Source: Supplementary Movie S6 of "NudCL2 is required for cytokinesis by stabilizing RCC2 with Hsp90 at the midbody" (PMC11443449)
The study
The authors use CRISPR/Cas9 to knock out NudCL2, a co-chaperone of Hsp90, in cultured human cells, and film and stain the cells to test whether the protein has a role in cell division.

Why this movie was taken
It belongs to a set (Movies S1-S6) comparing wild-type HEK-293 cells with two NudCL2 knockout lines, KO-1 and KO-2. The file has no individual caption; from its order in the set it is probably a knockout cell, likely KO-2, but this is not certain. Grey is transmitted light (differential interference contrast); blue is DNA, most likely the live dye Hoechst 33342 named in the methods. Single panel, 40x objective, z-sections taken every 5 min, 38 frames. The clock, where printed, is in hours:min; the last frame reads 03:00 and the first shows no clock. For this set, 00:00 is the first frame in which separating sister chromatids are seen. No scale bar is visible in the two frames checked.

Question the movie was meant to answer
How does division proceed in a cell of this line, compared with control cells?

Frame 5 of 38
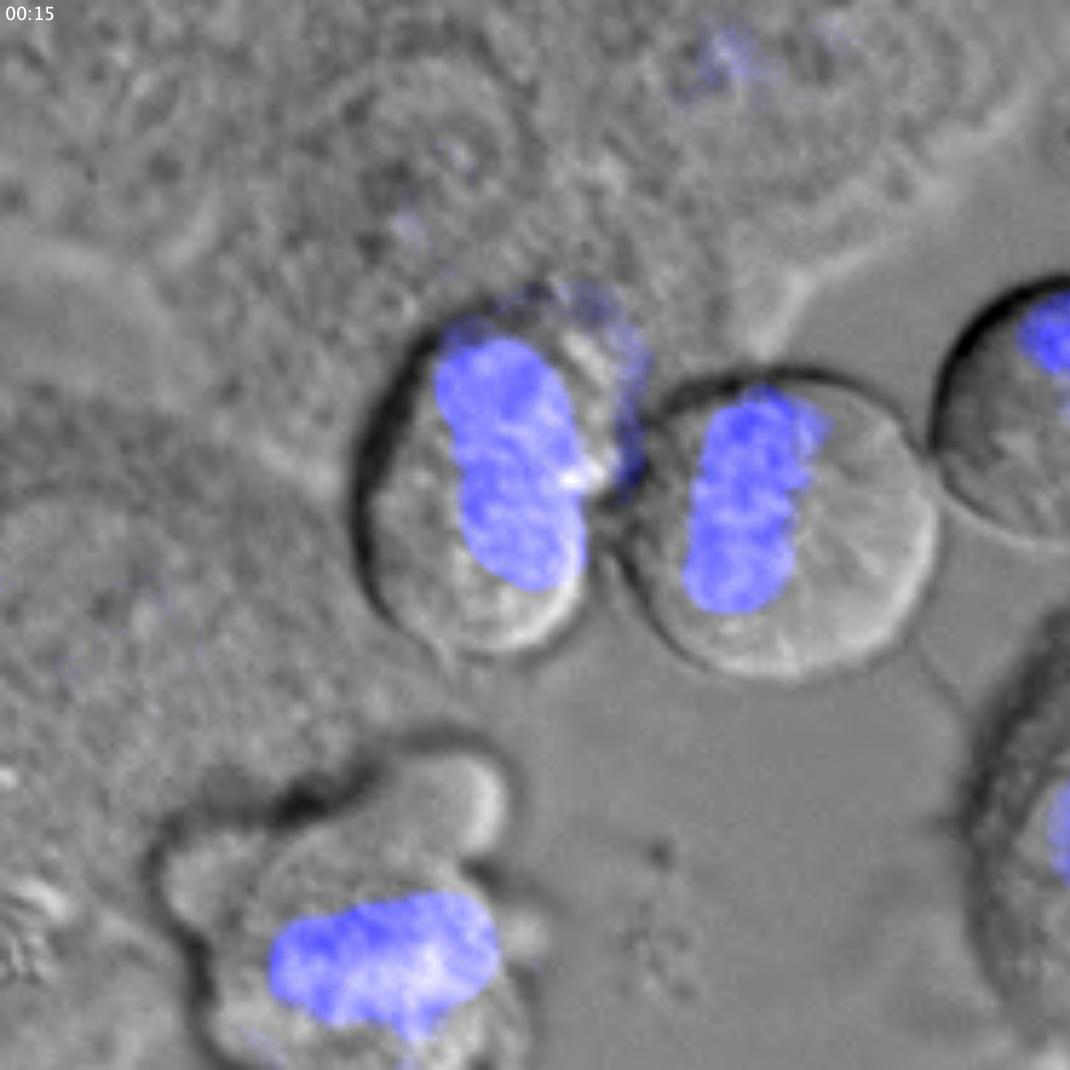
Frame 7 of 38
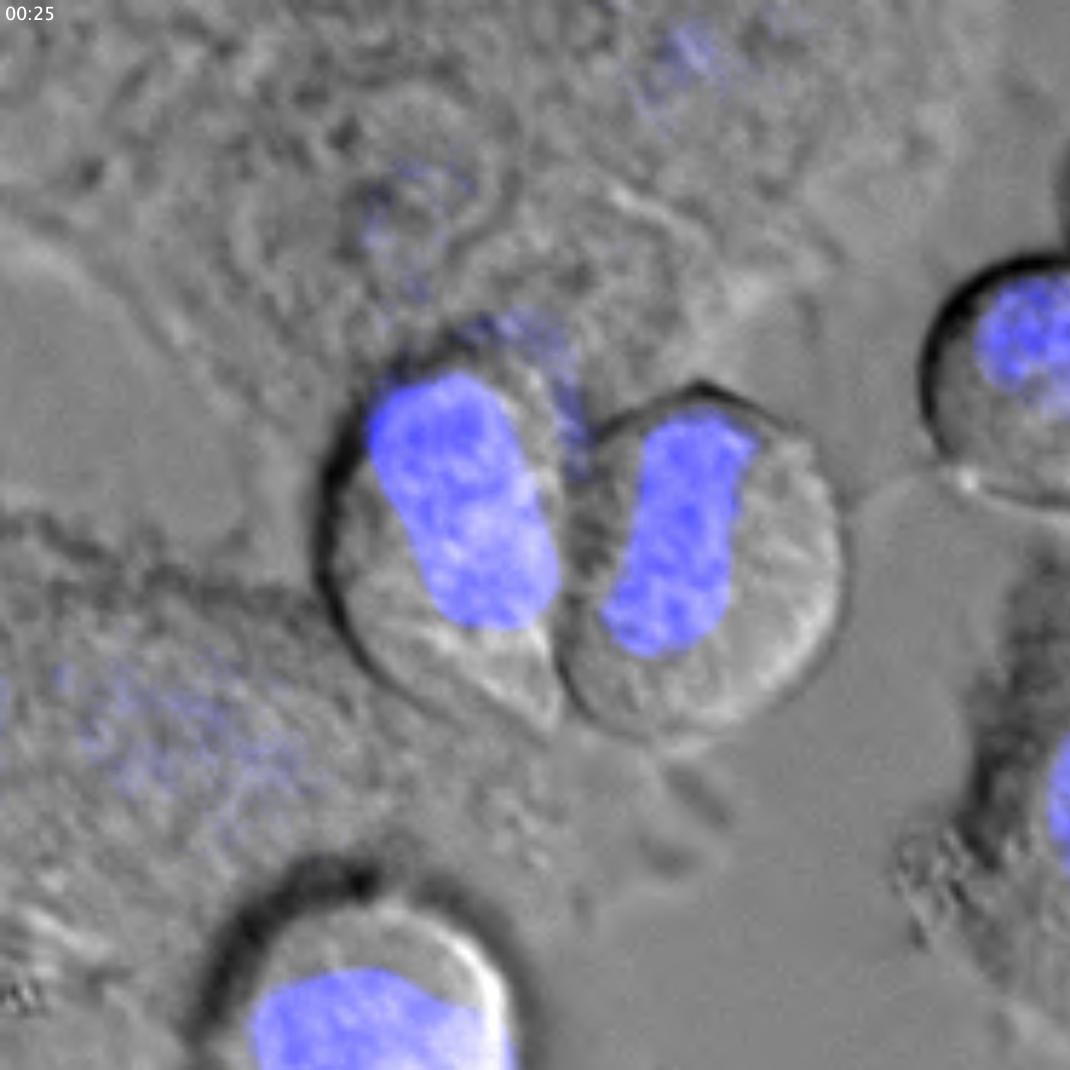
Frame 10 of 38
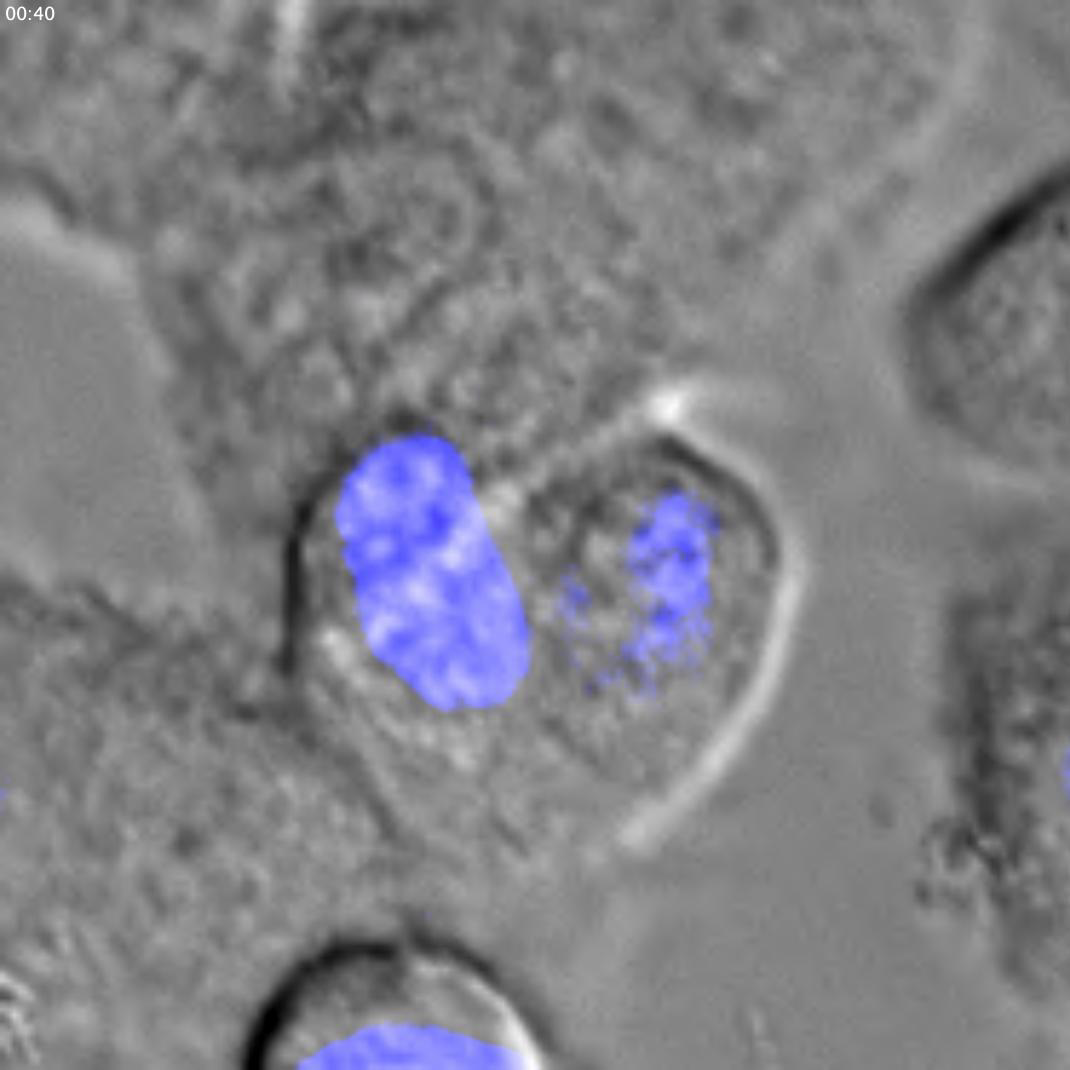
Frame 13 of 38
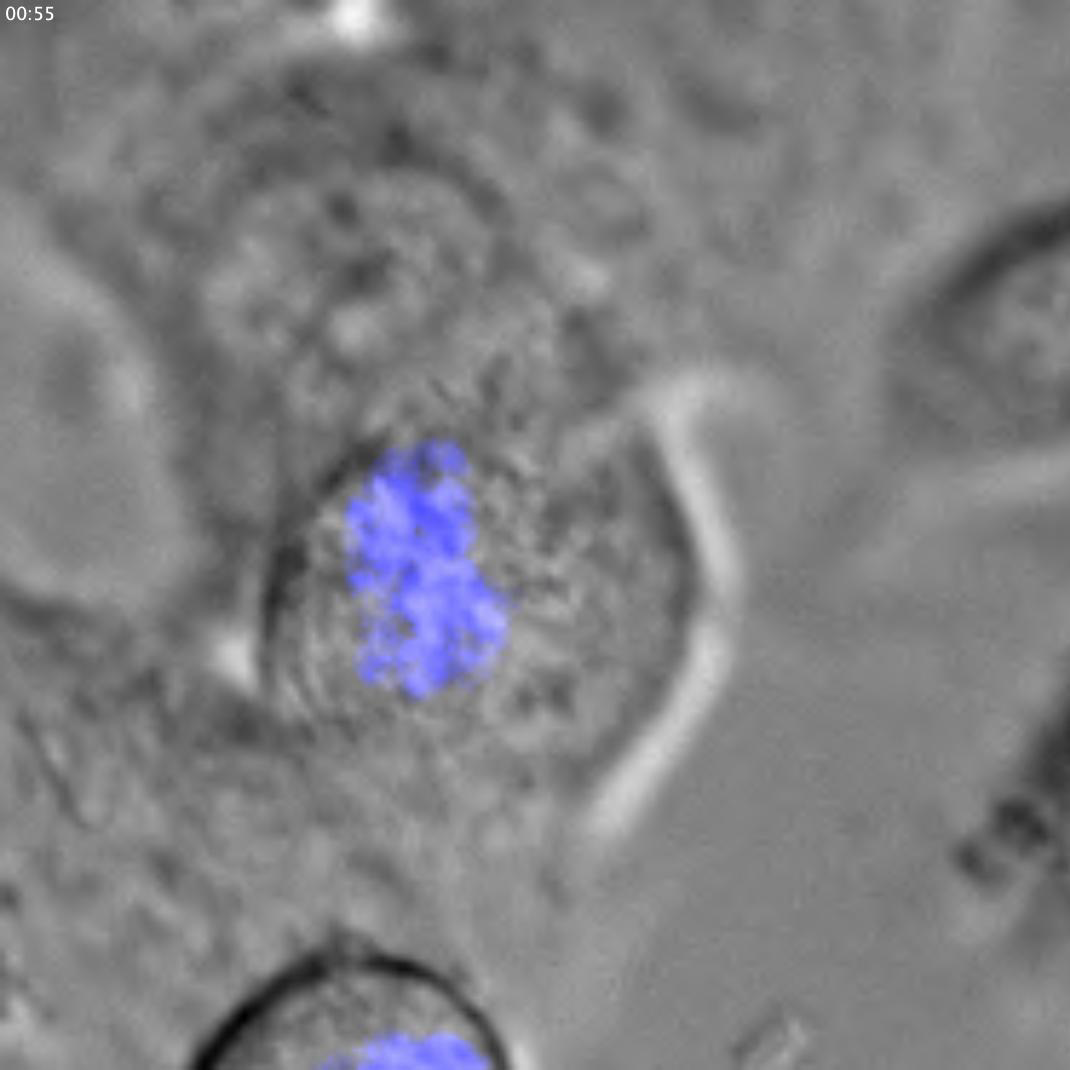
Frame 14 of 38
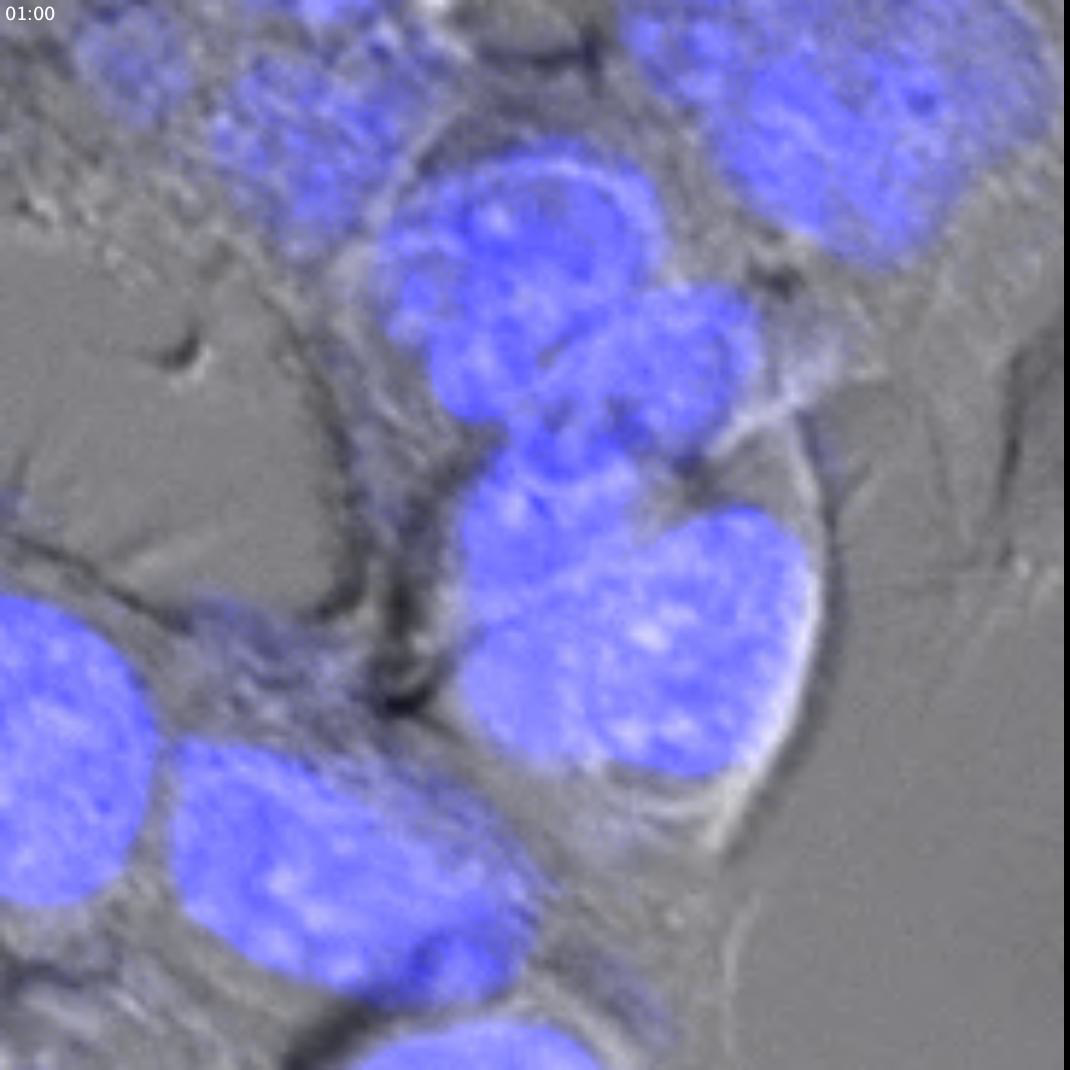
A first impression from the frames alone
The deeply furrowed daughters lose their border about 30-40 min after anaphase, leaving two nuclei in one outline. Frames: a deep neck divides the daughters at 00:05-00:15 and a sharp border lies between them at 00:30. The border is weak at 00:35 and cannot be followed at 00:40, and one outer margin surrounds both chromatin sets at 00:45-00:55. Established: a furrow can ingress fully and still regress if the bridge is not anchored. Inference: the defect lies in holding or maturing the bridge, not in building the ring. The loss takes about 10 min after a period of close contact, which resembles a threshold failure more than slow relaxation. Flattened, overlapping cells remain an alternative.

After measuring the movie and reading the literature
Daughter cells lose visible border after pinching apart
In one cell lacking NudCL2, the line between the two newly pinched daughters fades from view over roughly 35-55 minutes after the chromosomes part. This is the failed division the paper already reports, and the movie cannot show exactly when, or whether, the two halves truly rejoined.

A dividing cell first pinches in the middle and keeps the two halves joined by a thin bridge until the final cut. If the bridge is not held, the pinch relaxes and one cell keeps two nuclei. The first reader saw this in one cell of Movie S6 and placed the loss of the border at 30-40 minutes.

The tests that would settle it cannot be run here: no membrane marker, no exchange of a soluble protein, no full z-stack. Rejoining is therefore inferred.

The fading is seen, in this 1 cell. In clean DIC there is a deep neck at 00:05-00:15, a sharp border at 00:20-00:30, a faint one at 00:35, and one outer margin by 00:45-00:55. Line contrast falls from 55-57 at 00:30 to about 26 at 00:35. Against a clean loss, it then stays near 21 until 00:50, narrowly above all 12 reference sites, and enters texture only at 00:55.

Focus clouds the timing. In-focus DNA shrinks over the same frames, and at 01:00 plane and display change, with a 93-pixel shift and an inter-frame correlation of 0.09. In the new plane a line between two dark notches crosses the DNA until about 01:25, above reference texture at 2 of 6 frames. It may be a neighbour's edge, as a similar oblique line is present at 00:40, but a surviving border is not excluded. The speed of the loss says nothing firm about mechanism.

The other movies give mixed support. Of 3 other knockout movies, 1 is clear: in S2 (KO-1) a border is plain at 02:00, faint at 02:10 and gone by 02:15-02:20. In S3 (KO-2) it weakens but a crease remains at 02:20, and S5 (KO-1) is ambiguous because the daughters overlap. None of the 3 repeats the 30-40 minute timing. Both wild-type cells, S1 and S4, spread apart and stay joined by a thin bridge.

The paper reports the finding directly: about half of knockout cells show full ingression followed by regression. Fig. S1B uses this very cell as its KO-2 example, omitting 00:45-02:55. Figs 2 and S3 show disordered midbody proteins. The idea that the bridge fails to hold matches the paper's model but is untested in this movie. The nearest independent result I opened is late regression after loss of CLIC1 and CLIC4. Nothing established is left as new, so I score it low.

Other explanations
1. Border hidden by defocus, flattening or tilt at 00:35-00:55, with regression later (about 01:25 or after). For: DNA leaves the plane over the same frames, residual contrast to 00:50, the 01:00-01:25 line, and S2 losing its border only at 02:10-02:15. Against: the later line is oblique, the lost border vertical, and it resembles a neighbour's edge at frame 10. About 40% for the timing being wrong in this way; compatible with regression.
2. No regression; two separate flattened cells overlap to the end. For: no membrane marker, crowded field, overlapping DNA at 03:00, S3 keeping a crease to its end. Against: one margin at 00:45-00:55 and the authors' scoring. About 25%.
3. An abrupt threshold failure rather than slow relaxation. Two or three frames in 1 cell, confounded by focus, with a stepped fade to 00:55; 0 of 3 other knockout movies show it at this time. About 7%.

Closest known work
PMC11443449 (opened): same cell, same finding; I found no time or speed of border loss.
PMC6933522 (opened), nearest independent paper: CLIC1/4 double-knockout cells finish ingression, form a midbody, regress late and become multinucleated; same sequence, different protein. Nothing established is left as new.
PMC12886786 (opened): introduction says septins promote stable anchorage of the ingressed furrow at the bridge to prevent regression on completion of contraction.
PMC4821246 (opened): citron kinase loss misplaces midbody proteins; no regression passage found by my search.
PMC6339671, PMC7360774 (abstracts only): other NudCL2/Hsp90 roles.

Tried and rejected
Abrupt 10-min loss as a sign of a threshold mechanism: rejected as evidence (focus change; residue to 00:50). The 01:00-01:25 line as proof of a persisting border: not accepted (above reference texture at 2 of 6 frames). Nuclear tracking past 01:00: unreliable across the jumps. My earlier count of 3 of 3 other knockout movies losing or weakening the border: withdrawn after a closer look; only S2 is clear. Movie S8 could not be opened (limit).

